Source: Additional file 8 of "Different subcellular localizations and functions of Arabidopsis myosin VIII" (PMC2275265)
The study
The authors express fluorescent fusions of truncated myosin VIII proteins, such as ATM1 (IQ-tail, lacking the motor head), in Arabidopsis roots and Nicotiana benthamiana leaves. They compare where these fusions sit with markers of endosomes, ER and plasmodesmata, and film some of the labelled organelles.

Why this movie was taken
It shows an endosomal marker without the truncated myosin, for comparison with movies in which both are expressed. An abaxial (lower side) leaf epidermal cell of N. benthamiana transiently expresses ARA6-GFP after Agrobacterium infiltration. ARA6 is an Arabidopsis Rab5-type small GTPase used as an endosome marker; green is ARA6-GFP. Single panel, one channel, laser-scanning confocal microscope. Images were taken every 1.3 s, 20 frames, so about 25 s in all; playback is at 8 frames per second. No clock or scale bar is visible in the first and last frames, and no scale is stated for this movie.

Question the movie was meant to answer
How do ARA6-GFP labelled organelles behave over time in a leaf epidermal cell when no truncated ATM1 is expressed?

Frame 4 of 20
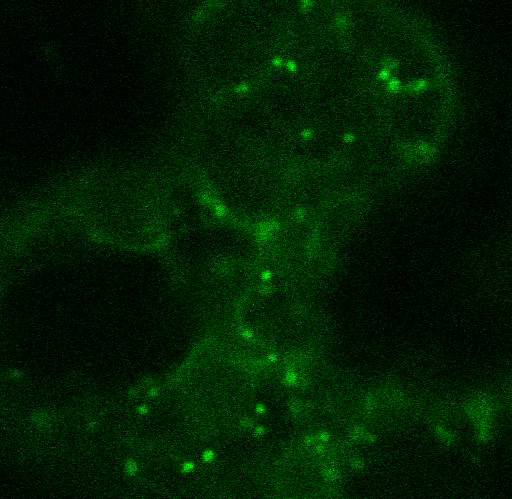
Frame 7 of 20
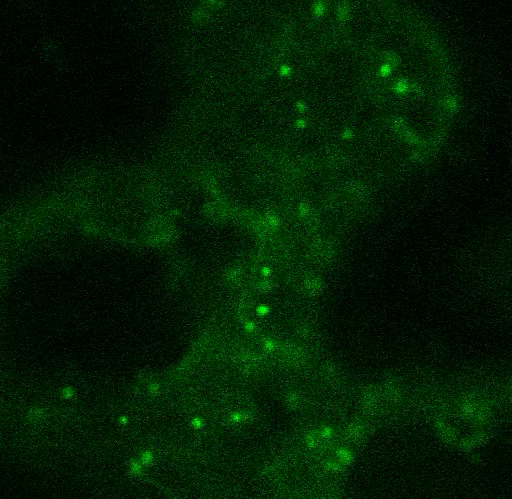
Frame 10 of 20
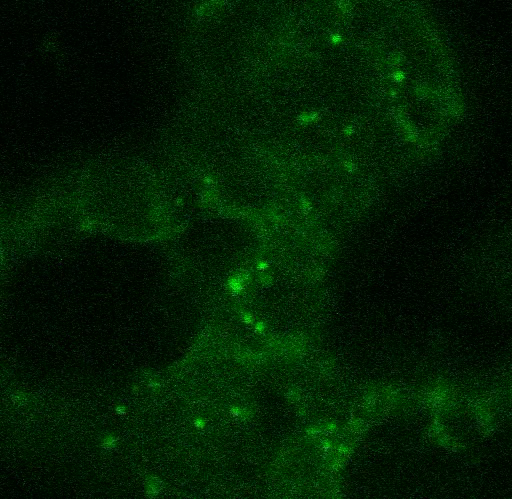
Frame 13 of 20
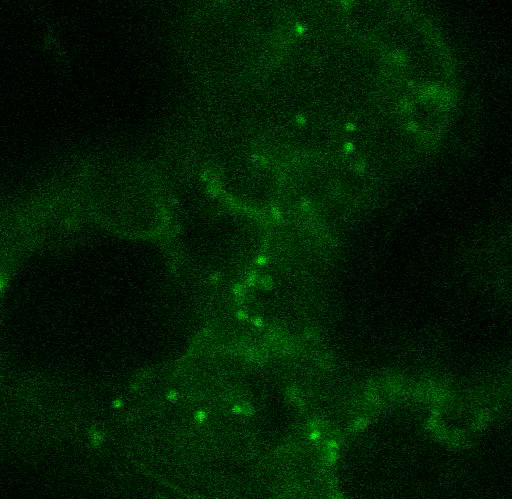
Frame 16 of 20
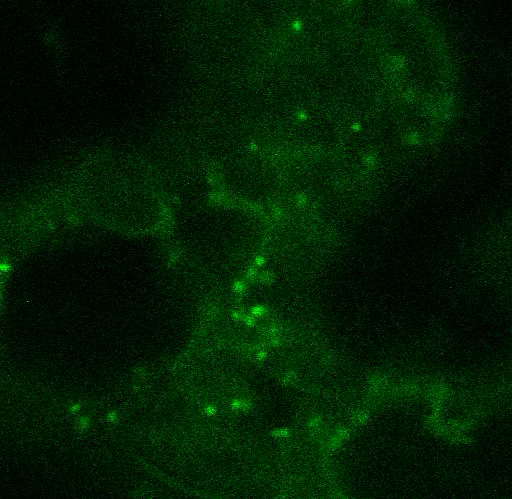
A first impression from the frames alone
The resting pair jumps apart, slowly closes up again, then keeps a near-constant gap. Seen: the two bodies nearly touch in frame 3, and in frame 4 one sits about three body-widths ahead on the arc. From frames 4 to 10 the gap shrinks gradually to a little over one body-width, mostly because the trailing body creeps along the strand. The gap then changes little until frame 17, although a bright traveller visits and leaves. The notes call this pair resting and describe only fast runs and pauses. Inference: this slow approach could be an elastic or membrane link drawing the two together, a shortening strand, or slow transport that ends at a common stop. Identity across frames 3-4 and during the visit is probable, not certain.

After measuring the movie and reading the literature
One endosome runs up behind another, then stays
In one pair in one cell, an endosome ran up a cytoplasmic strand behind another and stayed about two body-widths away for roughly ten seconds, which looks like ordinary stop-and-go traffic and resembles the 'dancing endosomes' already described in root hairs.

This is one pair of endosomes in one cell, and a cause cannot be tested: only ARA6-GFP is labelled, sampling is 1.3 s, and identities are partly inferred. The test for lasting joint movement came out against it.

The first reader saw two bodies on a curved strand jump apart, close slowly and keep a constant gap. In outline this is right. In frames 1-3 a rear body catches a front one, the gap falling from 17.6 to 7.9 px. In frame 4 the gap is 34.6 px. In frames 5-7 a bright traveller passes, so the rear body has two possible identities. With the simpler one the gap stays at 31-35 px through frame 6, then falls to 16 px by frame 9: a short run, not a slow approach. With the other it falls smoothly to 22 px and then rebounds at frame 7. In frames 4-8 the rear body moves 17 px along the strand and the front one 0.4 px.

The field drifts upward by about 23 px, and this was removed. With the bodies masked, the base of the strand stays within about 2.5 px in frames 4-11 while its distance below the front body grows; the same measure recovers an imposed 15% or 30% compression. So the strand did not shorten then, although its lower arm may shift sideways by about 4 px and it reshapes by frame 18. A link pulling from frame 4 is unlikely but not excluded.

From frames 9 to 17 the gap averages 15.1 px, SD 2.1 px: roughly held, not fixed. Between frames 8 and 9 both bodies advance by 12 and 14 px while cell edges hardly move. Steps of the two correlate at 0.80 over 7 steps, but at 0.29 (p=0.24) without that one, and at frames 14-15 the follower moves alone.

Closing and holding is not special to this pair. A detector loosened to find it also flags two others among nine close pairs here; none of those flagged elsewhere has been verified, and all other movies contain truncated myosin.

The source paper says only that these organelles are highly motile; Figures 4 and 5 show no dynamics. Actin-dependent, interrupted movement of an ARA6 homologue in this tissue is published. Root-hair endosomes that approach, hold a distance, move together and part are already named 'dancing endosomes'. The best reading is ordinary stop-and-go traffic; a brief association of that known kind remains possible but rests on one step.

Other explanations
1. Transient association of the close pair ('dancing endosomes'): about 12%. For: gap near 15 px over frames 9-17 and a joint 12-14 px step. Tested: correlation of simultaneous step vectors, frames 8-17, r=0.80 in 7 steps (permutation p=0.03), but 0.29 (p=0.24) in the 6 steps left when 8-9 is removed. At frames 14-15 the follower moves 8.5 px and the leader 0.4 px. So it rests on 1 of 7 steps.
2. Elastic or membrane link pulling the pair together from frame 4: about 4%. Against: under the simpler identity the gap does not fall in frames 4-6, the leader is not drawn back, and the follower's steps do not shrink as the gap does. Under the other identity frames 4-6 do look like smooth closure, so it is not excluded. A link cannot be seen in one channel.
3. Shortening or folding strand: about 4% for frames 4-10. Against: the base-to-leader height grows. For: small sideways shift of the arm, and clear reshaping by frame 18.
4. Exchange of the trailing body with the bright traveller in frames 5-7: about 35%, overlapping with the main explanation. Fluxes (6-10k dim body, 12-22k traveller, all brighter at frame 7) do not settle it.
5. Drift or noise alone: rejected; drift is field-wide and removed.
The remaining few per cent is for causes not listed.

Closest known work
Nearest: PMC4731515 (opened), Endosomal Interactions during Root Hair Growth. Late endosomes (GFP-2xFYVE, YFP-RabF2a) 'approached each other and subsequently, kept a relatively constant distance for some period of time before they quickly moved away', with synchronised movement for 10-35 s, named 'dancing-endosomes'. Same: approach, held gap, time scale. Differs: Arabidopsis root hairs and other markers. Left as new: only one possible example with ARA6 in a leaf cell, with synchrony resting on one step.
PMC3871812 (opened): CaARA6-GFP in N. benthamiana leaf epidermis, 1.3 s intervals; linear or curved tracks at 3.4 um/s interrupted by oscillation; cytochalasin D stops directed movement, oryzalin does not. Same tissue and homologous marker; no pairs in the passages read.
PMC13680970 (opened): runs and pauses of organelles in N. benthamiana and coupling between organelle types; not endosome pairs.
PMC10645962 (opened): traffic jams and paired cargo moving in tandem in animal cells (COS-7).
PMC5853478 (not opened; abstract opening only): Golgi-ER tethering in plants.

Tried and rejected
Drift as cause: field-wide, removed. First strand test: the ridge at x=250 lies beside the leader and is biased by it, so it was replaced by a body-masked base measurement with a compression control. The lower-arm offset in that test went to the search edge in the 30% control, so it is not validated and is used only as a caution. Strand shortening in frames 4-10: not supported. Unusual closure: a 16 px fall was the largest of ten pairs in one run, but another pair fell 17 px in another. Unusual constancy: other nearby pairs had gap SDs from 0.4 px. Sustained synchrony: failed without frames 8-9. Minimal-path arc lengths followed the chord and added nothing. The linker drops steps above about 15 px, so fast runs are undercounted. No absolute speeds, as this movie has no scale. Duplicate frames in S5, S6 and S9 removed. Faster imaging, an actin or ER label and drug treatment cannot be run on these data.

